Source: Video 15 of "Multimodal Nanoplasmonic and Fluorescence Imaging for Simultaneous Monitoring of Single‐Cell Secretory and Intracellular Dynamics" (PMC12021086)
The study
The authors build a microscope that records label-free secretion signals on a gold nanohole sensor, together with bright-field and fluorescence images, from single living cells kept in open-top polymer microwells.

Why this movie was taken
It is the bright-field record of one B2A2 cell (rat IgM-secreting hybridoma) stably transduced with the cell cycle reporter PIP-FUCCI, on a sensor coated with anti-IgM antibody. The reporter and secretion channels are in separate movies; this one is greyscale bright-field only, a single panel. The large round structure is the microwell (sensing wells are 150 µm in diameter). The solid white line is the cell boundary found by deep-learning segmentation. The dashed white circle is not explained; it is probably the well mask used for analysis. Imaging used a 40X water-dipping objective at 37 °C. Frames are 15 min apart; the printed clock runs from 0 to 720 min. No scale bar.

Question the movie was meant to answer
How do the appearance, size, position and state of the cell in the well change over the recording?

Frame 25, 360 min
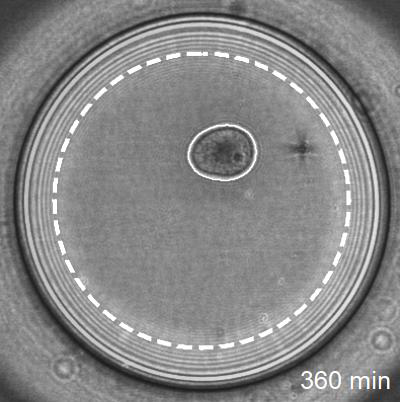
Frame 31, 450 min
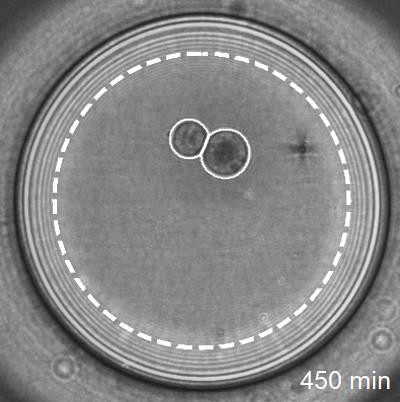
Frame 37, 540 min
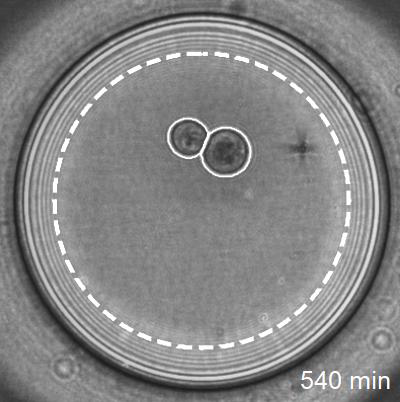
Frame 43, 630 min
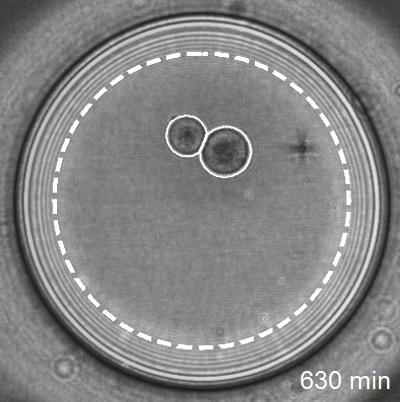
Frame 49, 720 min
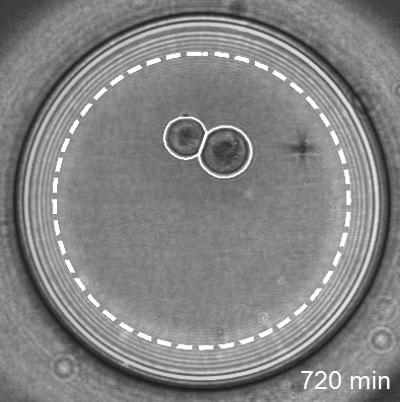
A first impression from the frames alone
The roughly 2:1 daughter volume ratio would give equal volume per nucleus if the larger cell is binucleate. Seen: widths of about 20 and 15.5 µm at 450 min, and about 21 and 17 µm at 720 min, give a sphere-volume ratio near 2 that changes little. Both daughters grow by a similar proportion. The notes also report that the companion reporter rises in both at nearly the same time, although smaller cells often need longer in G1. Inference: if three lobes held three nuclei and two lobes merged, the larger cell would carry two nuclei at about the same volume per nucleus as its sister. That would explain the ratio, the proportional growth and the synchrony together. A 2:1 ratio could still be coincidence.

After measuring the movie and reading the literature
Two-to-one daughter cells, no sign of extra nucleus
In one filmed division, an antibody-making cell passed through a three-lobed shape and left one daughter about twice the volume of the other; both then grew in proportion, but the nuclear marker shows one rounded patch in the larger daughter, so the proposed two nuclei are not supported, although nuclei were never counted directly.

The test that would decide this could not be run: nuclei were not counted, since there is no DNA stain, no depth information and no PIP movie among those opened. The evidence below is indirect and concerns one division.

The observation holds. After division between 405 and 420 min this IgM hybridoma leaves two touching daughters whose estimated volumes differ by 1.87-2.07 in 20 of 20 frames, without a significant trend. They grow 1.21-fold and 1.26-fold, and Gem-mCherry starts to rise in both at about the same time. The authors report the daughters' G1 and S phases as synchronous.

The division is odd. At 420 min there are three outlined bodies and a small bleb. By ellipsoid volume, middle plus lower matches the large daughter (57.2k against 53.3k), and middle plus upper does not match the small one (41.7k against 25.3k). So two lobes probably merged, as the first reader supposed. But the same estimate falls by a quarter from mother to daughters, and the lower lobe is nearly twice either other lobe, so three equal nuclear units are not suggested.

The nuclear signal speaks against two nuclei. In 10 of 10 frames from 585 to 720 min the larger daughter has one rounded Gem patch, median axis ratio 1.12, the same as the mother's before mitosis. Simulated pairs of nuclei looked this round throughout ten frames in 1-14% of runs with a fixed axis and in none with a turning cell; single nuclei did in 90-100%. The published PIP panel also shows one bright core at 7.5 h. Against this, the simulated single nuclei are rounder than the real ones, a two-part dark core appears near frame 40, and no real binucleate cell tested the measure. Stacked nuclei, or one nucleus with extra DNA, remain possible.

The supporting arguments do not discriminate. Integrated Gem, at 1.54-1.71, fits neither one nor two genomes clearly. Raji B cells born larger add more volume (PMC6095894), so growth in proportion needs no second nucleus. Synchronous S entry after about an hour of G1, sampled every 15 min, is plausible for any sisters (inference). A twofold ratio in one division can be coincidence.

My reading is an unequal, lobed cytokinesis with one nucleus per daughter, about 75%; its cause is untested. The nearest opened paper, on confined HeLa cells, already shows multi-daughter division, re-fusion and unequal daughters (PMC3382600); only the unconfined hybridoma setting is left. The one other division measured, in a CHO cell, began unequal and evened out to about 1.16 in area. A DNA dye with optical sections would settle it.

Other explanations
(a) Binucleate large daughter after tripolar mitosis and remerging of two lobes: about 10%. For: middle + lower lobe volumes match the large cell; Gem had lost nuclear contrast by about 345 min and division was at 420, so mitosis may have been slow. Against: a single round patch in 10 of 10 frames; the lower lobe alone is nearly twice either other lobe, so there are not three equal units; no recognisable nucleus is seen in the middle lobe.
(b) One larger nucleus with extra DNA (restitution, unequal segregation or nuclear fusion): about 12%. The larger patch is about 1.14x wider than its sister's (about 11.5 vs 10.1 µm), but nuclei usually scale with cell size, so this counts no DNA. Roundness does not test this rival.
(c) Outline artefact: about 3%. Outlines fit visible cell edges in the frames viewed.

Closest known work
Nearest: PMC3382600 (opened): confined HeLa cells give multi-daughter divisions, unevenly sized daughters and re-fusion of cells after division. Same: more than two bodies, re-fusion, unequal sizes. Differs: squeezed HeLa cells, against an open-top well here. What is left as new is only the setting: one unconfined hybridoma division with cell-cycle reporters.
PMC13325660 (opened): spontaneous tripolar mitosis at about 1-2% in MCF10A, with failed cytokinesis and polyploid progeny. Differs: nuclei and chromosomes were examined there.
PMC6721694 (opened): spontaneous fusion of cell pairs at 0.2-0.4% in two cancer lines, raised by heat; fusion makes polyploid cells.
PMC6095894 (opened): size homeostasis after unequal division through G1 length and growth rate; in Raji B cells added volume rises with birth volume, so a larger lymphoid daughter that adds more is not surprising.

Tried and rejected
Integrated Gem as a DNA measure: 1.54-1.71 from 585 min lies between one and two genomes and total reporter also follows cell volume. Fig 4g PIP means (about 1.8 vs 1.35, by eye) times the area ratio give about 2.2, as volume sharing of a soluble protein would. Counting peaks: most simulated binucleates gave one peak, so finding one peak means little and elongation was used. The small daughter's signal split in two at the 80% level in frames 42 and 43 (contrast below 1.6) and reached axis ratio 1.71 at the 70% level; low contrast and compression blocks probably explain this, but it shows the limit of the data. The mother range of 1.05-1.27 in my first version came from selected frames; over all 23 frames the maximum is 1.33. First attempt at CHO outlines found none; repeated in a check. SYTOX display level in the cell area stayed low, 1.6-2.7 of 255.

